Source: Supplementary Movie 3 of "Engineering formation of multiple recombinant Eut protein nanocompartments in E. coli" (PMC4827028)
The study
The authors work on Eut microcompartments, protein-shelled bodies that enclose enzymes in bacteria. They express Salmonella Eut shell proteins in E. coli and ask which other eut genes affect compartment formation, comparing with native Salmonella enterica LT2, wild type or lacking eutQ.

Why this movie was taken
It is the native, wild-type case. By file order and text, it shows wild-type S. enterica LT2 grown on ethanolamine to induce microcompartments. Cells carry a plasmid expressing EutC1-19-EGFP (green), EGFP fused to a short signal peptide that targets cargo into Eut compartments. Single field, fluorescence only, 100x objective, cells immobilized in mounting oil; images were 2D-deconvolved to remove out-of-field light. Green arrows are drawn on the frames; their meaning is not stated. 109 frames; no clock or scale bar is visible in the frames seen, and frame interval is not given.

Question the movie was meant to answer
How is the tagged EGFP distributed inside wild-type cells under compartment-inducing conditions, and does its distribution change over time or stay fixed?

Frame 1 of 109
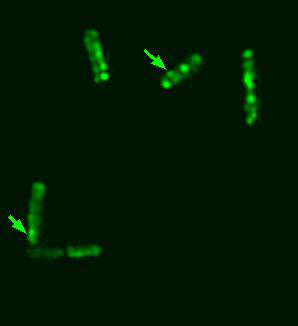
These Salmonella cells were grown on ethanolamine, which is known to induce the eut operon and assembly of Eut microcompartments: protein shells, typically 100-150 nm across [PMC3299773], built from EutS, M, N, L and K. Inside, ethanolamine ammonia-lyase (EutBC) splits ethanolamine into ammonia and acetaldehyde, and the shell holds this volatile, toxic intermediate close to the enzymes that convert it to acetyl-CoA and ethanol. The first 19 residues of EutC act as an address tag, so EutC1-19-EGFP should report where compartment cargo gathers; in earlier work the same fusion gave no foci in Salmonella grown on glycerol, and untagged EGFP gave none either [PMC3299773]. The movie can test whether those sites stay put or move.

At the start, the reporter is already concentrated in discrete foci in the three upper rods, with several per cell, at the poles and along the length, over a dimmer cytoplasmic signal. The three lower rods hold it more evenly, with only weak local concentrations, and one of the end-to-end pair is much dimmer; plasmid expression and compartment induction probably vary between cells. The foci fit cargo packed into compartments, but each is diffraction-limited and could be one compartment, a cluster or an EGFP aggregate, and deconvolution can sharpen graininess. A single frame cannot show whether they are mobile.

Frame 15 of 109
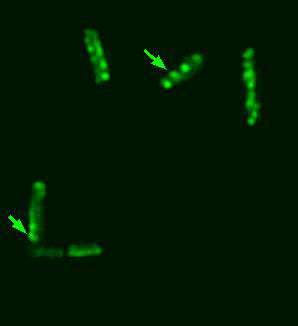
The cargo foci are not all locked in place: some shift within cells that stay almost still, while others hold position. In the arrowed short rod, the focus by the arrow moves inward from the cell's side by roughly a third of a cell width, mostly in the later part of the interval, while the bright polar and mid-cell foci barely move. In the long rod beside it, the foci in the half nearer the lower pole rearrange: one bright spot loses definition as signal spreads into neighbouring spots, and the polar focus sharpens. Near the arrowed pole of the lower rod, one weak concentration becomes two.

Such small, uncoordinated shifts fit compartment-sized bodies jostling in crowded cytoplasm, with the still ones probably larger, clustered or wedged at the pole by the nucleoid. EGFP aggregates could do the same. Spots that appear to split or fade may be neighbours separating or leaving focus, so this does not show assembly or division of compartments.

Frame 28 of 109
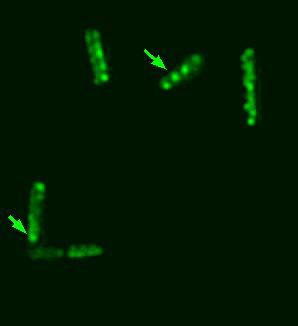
The cargo bodies keep moving without spreading evenly through the cell, and their mobility depends on where they sit. In the arrowed short rod, the focus that had been drifting inward settles on the cell's long axis about midway through the interval, then stays there, compact and brighter, lined up with the polar and mid-cell foci that have barely moved. The brightening probably reflects a body coming into focus or meeting a neighbour rather than loading new cargo.

The long rod is livelier: just short of its lower pole, a focus bulges at one side, then signal leaves that side and a bulge persists on the opposite side, while the polar focus stays anchored. One body may have crossed the cell, or two may have shifted, since crowded foci lose their identity. This back-and-forth fits confined, diffusion-like motion better than directed transport.

In the arrowed lower rod, the two spots did not last; signal gathers again at the pole, weakening any reading of splitting.

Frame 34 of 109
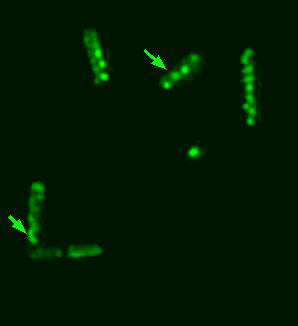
The cargo bodies continue to jostle locally, and no cell's pattern either disperses or merges. In the arrowed short rod, the focus I described as settled on the long axis is not locked there: it jumps toward the arrowed side, returns within a frame or two, and ends dimmer. The polar focus holds position, while the mid-cell focus shifts slightly toward the opposite side and is still displaced at the end, so it is not fixed either. The quick out-and-back motion fits a body rattling in a small pocket of cytoplasm, perhaps bounded by the nucleoid and neighbouring bodies.

In the long rod, the blurred column resolves into about eight foci, nearly in single file. The side bulge near its lower pole persists as a distinct focus. Small shifts or better focus probably separated bodies that already existed, so this is not evidence of new assembly.

A bright, round object appears between the cells only in the last frame. No cell is seen releasing it; it is probably a drifting particle or an end-on cell, not an expelled compartment.

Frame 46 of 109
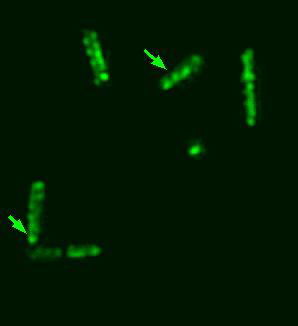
The cargo bodies in the long rod regroup locally while its polar focus stays anchored. Signal gathers in the half away from that pole early in the interval and remains as a broad, bright patch, probably neighbouring bodies coming too close to resolve rather than fusing. The side focus near the anchored pole persists for most of the interval, then disappears into the column at the end, so that body was not fixed to the cell edge.

The unarrowed upper rod shows the same contrast: its bright polar focus holds while two foci behind it lose definition. Bodies at the pole may be larger, clustered or excluded by the nucleoid. In the arrowed short rod the foci keep their order and merely blur slightly.

The round object stays put while its bright core repeatedly changes between round and elongated. That makes my drifting-particle suggestion less likely; an end-on cell with cargo moving inside fits better, though tumbling in place remains possible.

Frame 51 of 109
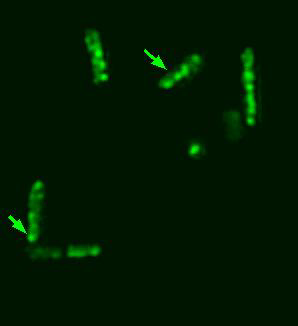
The cargo bodies regroup reversibly, which supports my reading that the broad patches were neighbours too close to resolve rather than fused compartments. In the long rod, the patch away from the anchored pole narrows about midway through the interval and ends as separate foci along the axis, while the polar focus holds its place. In the upper unarrowed rod, the foci behind the pole regain definition. The mid-cell signal in the arrowed short rod blurs into a band, then resolves into two foci again, while its polar focus stretches sideways and inward, so a pole does not fully hold its cargo still. Fusion or dispersal would not be expected to reverse so readily; crowded bodies jostling in cytoplasm would.

A faint, rod-sized patch appears beside the long rod's anchored pole only in the last frame. It is probably another cell drifting toward the focal plane, because the long rod loses no visible signal. Its lack of foci says little about its compartments, since defocus would blur them. Its sudden arrival shows that unattached material can enter the field, so the round object could likewise be a cell that drifted in and stuck end-on.

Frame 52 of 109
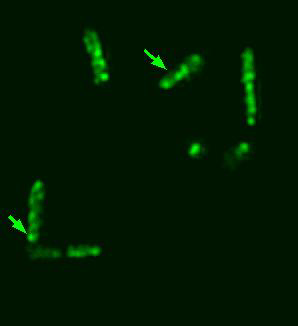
The unattached cell beside the long rod is probably turning as it moves, which supports my reading that defocus hid its cargo. In one frame the faint rod-shaped patch disappears, and about a cell length away, just beyond the long rod's anchored pole, an object appears with one bright, compact end fading into a dim tail. If it is the same cell, it now lies tilted, with one end near the focal plane. The bright end may hold a polar cargo focus or may simply be the part in focus. Drift in the mounting medium or flagellar swimming could move it; one step cannot separate them.

The long rod keeps its polar focus, so nothing suggests it expelled this material. In the attached cells, cargo bodies shift only slightly: the long rod's foci behind that pole blur together, and the arrowed short rod's mid-cell pair partly merges, within the reversible jostling seen before.

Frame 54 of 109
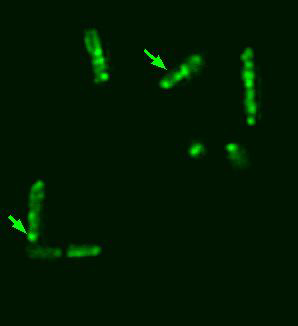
The unattached cell is now swivelling nearly in place, which strengthens the view that it is a tilted rod. Its bright end swings away from the long rod's pole in the first frame step and then holds. Its dim tail sweeps from one side to the other, while the midpoint between the two ends hardly shifts. Swivelling like this fits a cell lightly stuck to the surface, turned by Brownian motion or by a flagellum; two frame steps cannot tell these apart. The bright end stays bright throughout, so it may hold polar cargo, though it could simply remain the end nearest focus.

Inside the attached cells, cargo bodies only jostle. The long rod's blurred column separates again into foci while its polar focus stays anchored, and the arrowed short rod's mid-cell pair separates, then partly re-merges. Because these cell bodies stay still, their cargo rearrangements are not the product of whole-cell movement like that of the loose cell.

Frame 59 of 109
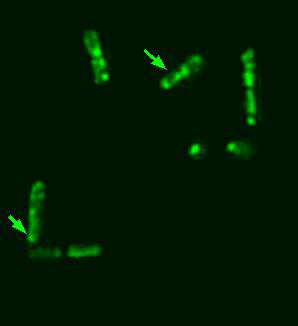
The loose cell now appears tethered by its bright end. On arrival it turned about its midpoint; now that end barely moves while the dim tail swings widely around it, from pointing toward the long rod's side of the field to the opposite side, then back over the last two frames. The steadily bright end is therefore probably the attached, in-focus pole, and the tail extends out of focus. Reversals confined to about a quarter of a turn fit Brownian wobble on a tether, but a flagellar motor that switches direction, or full turns missed between frames, could look similar.

In the long rod, the foci behind the anchored polar focus blend into a continuous column, and a dark gap opens near mid-cell, where signal falls from about 0.8 to 0.5 of the cell's average. A similar gap lay there in the opening frames and then filled, so cargo bodies have probably shifted aside again; a gap in cargo signal alone does not show a division septum, and one that has closed before is unlikely to be a finished one. The arrowed short rod's mid-cell pair briefly separates and closes up again, so its jostling remains reversible.

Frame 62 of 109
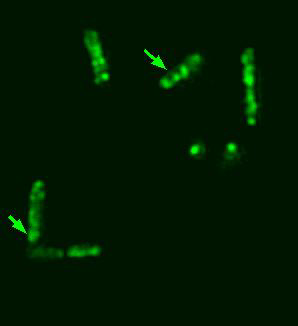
The loose cell keeps pivoting about its bright end, which supports the tethered-pole reading. Its dim tail shifts slightly one way, then sweeps back past its starting direction through roughly a right angle over the last two frame steps, while the bright end barely moves. The tail also ends fainter and shorter in outline, so the cell has probably tipped further out of the focal plane. It now resembles the round object, making an end-on, attached cell a more convincing explanation for that one too. The swing could still be Brownian or flagellar.

In the long rod, a little cargo signal returns to the mid-cell gap as the column behind the anchored polar focus breaks up and a focus bulges at one side. The gap becomes shallower but does not close: it stays at about two thirds of the cell's average signal. Bodies have probably shifted toward it, and this says nothing new about a septum. The arrowed short rod's mid-cell pair separates again in the last frame while its polar signal stays put, so local mobility continues without dispersal.

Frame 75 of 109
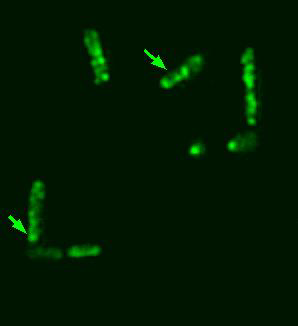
Cargo in the attached rods now largely keeps one arrangement. From the frame 61-62 step onward, frame-to-frame rearrangement falls by roughly a quarter in all five attached cells at once. Stiffer cytoplasm in energy-poor cells could slow cargo, but such a sudden, shared drop, with the whole cells' slight jitter fading at the same frame, points more to a change in recording or in the mount.

The loose cell still swings back and forth on its tether rather than spinning. Its dim body starts pointing away from the long rod, swings up beneath that rod's anchored pole, swings back through its starting direction toward the round object's side, then retraces its path. The bright end hardly shifts, so attachment at or near that pole holds up. The arc now approaches half a turn, wider than the quarter I gave earlier. No sampled position lies in the opposite sector, which favours thermal wobble limited by the tether or surface over steady flagellar rotation, though faster turns could be missed.

In the long rod, cargo behind the anchored polar focus merges into a smoother column, and the mid-cell gap persists throughout, deepening slightly at the end. The arrowed short rod's foci keep their order with slight jostling.

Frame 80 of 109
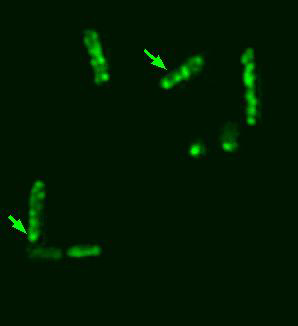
The loose cell now turns steadily in one direction about its bright end: its dim body moves away from the space beneath the long rod's anchored pole over successive frames, until it points about 70 degrees from where it began. This takes it into a sector I had listed as unvisited, so the limited arc no longer favours thermal wobble as I argued. Slow flagellar turning is again plausible, although a short one-way run can arise by chance. The bright end shifts by less than a cell width, so the tether probably has some slack. At the end the brightest signal sits to one side of that pole, which fits a cargo focus better than a pole that is merely in focus.

In the long rod, the mid-cell gap becomes slightly shallower but remains, while the polar focus holds. The cargo bodies on either side keep nearly the same arrangement, so neither a septum nor open cytoplasm there can be read from this interval. The arrowed short rod's foci keep their order.

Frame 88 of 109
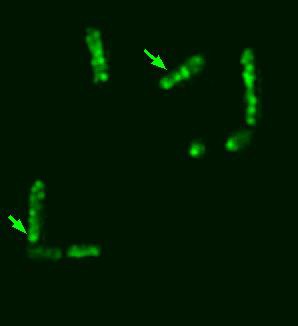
The loose cell reverses instead of continuing around its tether, so the one-way turn I reported is now weaker evidence for steady flagellar rotation. Its dim body wavers near its starting direction, swings back toward the long rod's side by about 70 degrees in the single step to frame 84, rebounds slightly, then roughly holds there. Thermal wobble, a reversing motor or brief sticking could explain this. By the end the body is sharper, probably because it tips toward the focal plane, yet it stays dimmer than the compact spot at the tethered pole, which favours real polar cargo.

The round object's bright core still sits off-centre within a dimmer disc about one cell wide, as it has in several earlier frames, which suits an end-on or tilted cell.

In the long rod, cargo behind the anchored polar focus resolves into separate foci again, and the mid-cell gap persists; the arrowed short rod's foci keep their order. Graininess in the end-to-end lower cells flickers from frame to frame with no shared trend, so it gives no sign of new compartments.

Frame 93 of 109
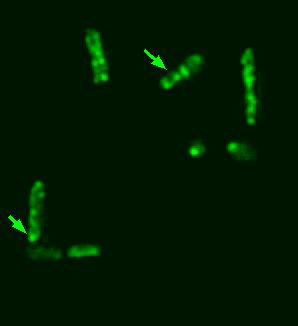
The loose cell's motion about its tether becomes jerky. Its dim body first sharpens as it lies flatter, near the focal plane, then turns over two frame steps through about 60 degrees, away from the long rod. In the next step it jumps back through roughly a right angle, past its starting direction, then slows. The bright pole shifts by about half a cell width, so the tether has slack. A reversing flagellar motor or slack tether buffeted by Brownian motion could do this. The jump could also be most of a turn the other way, missed between frames.

In the long rod, two foci behind the anchored polar focus blend into a column with a sideways bulge, probably cargo bodies crowding again. The arrowed short rod's foci keep their order. Graininess in the end-to-end lower cells keeps flickering without a trend, which fits noise or processing rather than new compartments.

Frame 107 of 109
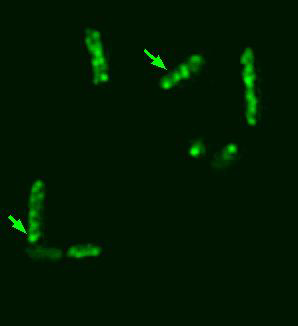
The loose cell swings its body through roughly a right angle about the tethered pole, from the side beneath the long rod toward the round object. It first tips back slightly and lies flat, so that its whole length sharpens, with the spot at the tethered pole still much brighter than the body; then it turns steadily, by roughly 20 degrees per frame, until frame 98. After that it wavers back and forth, then swings again at the end. These runs and reversals fit a tethered cell buffeted by thermal motion or turned by a reversing motor better than steady rotation. The compact spot persists as the body changes direction and tilt, and outshines a body in better focus, which supports polar cargo.

In the long rod, the foci behind the anchored polar focus separate briefly, then blend into a column that now reaches almost to it, and the mid-cell gap partly fills, so cargo bodies are probably crowding together again. In the arrowed short rod, foci keep their order, while signal at the far pole condenses into a clearer spot, probably by local movement or refocusing.

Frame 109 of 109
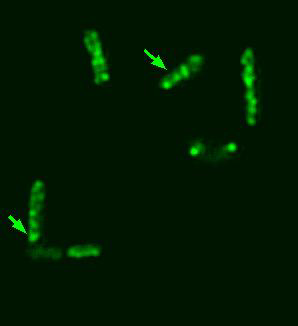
The loose cell keeps swinging about its tethered pole, its body turning further toward the round object over both frame steps. The body fades as it turns, probably tipping out of focus, while the spot at that pole stays bright and compact, again favouring polar cargo. The round object also keeps its off-centre core beside a dimmer lobe, consistent with a tilted cell.

In the long rod, the column behind the anchored polar focus separates into foci once more in the last frame, and the mid-cell gap deepens a little, so that crowding was reversible too. The arrowed short rod's foci keep their order.

Over the whole movie, cargo in the well-focused cells stays in several discrete foci, without spreading evenly or merging into one body. The foci shift locally, clearly so up to frame 61 and much less afterwards, when every attached cell quietens in the same step. That fits many separate compartments or clusters, confined in crowded cytoplasm. The long rod's lower polar focus and the bright pole of the unarrowed upper rod are among the steadiest, but not every polar focus is still. The reporter marks cargo, not shell, so aggregates remain possible, and without a frame interval the mobility cannot be given a rate.

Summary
Ethanolamine induces Salmonella to build Eut microcompartments, protein shells known to confine toxic acetaldehyde beside the enzymes that consume it. EutC1-19-EGFP carries a cargo address tag, so its foci probably mark compartments or clusters of them. At frame 1 the three upper rods already hold several foci each, while the lower rods are more even or grainy. From frames 1 to 34, a focus in the arrowed short rod drifts inward, settles on the long axis, then jumps out and back, while the polar focus barely moves. In the long rod, foci crowd into columns and separate again (frames 46-51, 59-62, 107-109), while its lower polar focus, sharp by frame 15, holds its place. This reversibility favours confined jostling over fusion. From frame 62, rearrangement drops in all attached cells at once and the patterns stay nearly fixed. A round object, probably an end-on cell, appears at frame 34. A loose cell arrives around frames 51-52 and soon pivots about one pole to the end. Attached rods show no obvious growth or division.

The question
The movie answers this partly. In well-focused wild-type cells, tagged EGFP is concentrated in several discrete foci, at poles and along the length, over a dimmer cytoplasmic signal (frame 1). The punctate pattern persists to frame 109, but its details change. Individual foci shift locally (frames 1-34 in the arrowed short rod), and neighbours blur and separate (frames 46-51 in the long rod), without spreading evenly or merging into one body. After frame 61 the changes are much smaller. The lower rods show this less clearly. In companion Movie 4, by file order the eutQ mutant, most cells instead carry one bright focus at a pole that stays there. That matches reports that cargo without EutQ collects in a single polar aggregate apart from the shell [PMC12487888], so many dispersed foci look like the normal encapsulated state rather than simple aggregation. In an earlier study this fusion formed moving foci in Salmonella on ethanolamine, but none on glycerol, and untagged EGFP formed none [PMC3299773]. This movie itself has no shell marker, untagged control or frame interval, so it cannot prove encapsulation or give a rate, and focus changes can mimic small movements.

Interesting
First, cargo rearrangement falls abruptly between frames 61 and 62 in all five attached cells, and the cells' own slight jitter fades at the same step, while the loose cell keeps swinging. I am confident in the drop, not the cause. A change in frame interval, processing or mounting is likelier than five cells stiffening together, though cytoplasm can become less fluid when metabolism falls. Recording frame times, and imaging cells with and without an energy poison, would separate these.

Second, mobility may depend on position: the long rod's lower polar focus stays put while foci behind it rearrange. The rule is not strict, since its other pole and the arrowed rod's polar focus change shape, so confidence is low to moderate. Nucleoid exclusion, larger clusters or a polar anchor could explain it; tracking foci with labelled DNA and a shell marker would test it. The long rod's cargo also leaves a mid-cell gap, present at frames 1-15, filled around frames 20-53 and open again from about frame 55 to the end, partly filling near frames 102-106. Having filled once, it is unlikely to be a finished septum early on; an early division site or the nucleoid could shape it later. Membrane and DNA stains would help.

Third, the loose cell pivots about a pole carrying a compact bright spot, often with reversals. Its pivoting is fairly clear; whether flagella or thermal motion drive it, and whether the spot is cargo, are uncertain. Faster imaging of motile and motor-deficient (motA) cells, with a membrane dye, could separate these.

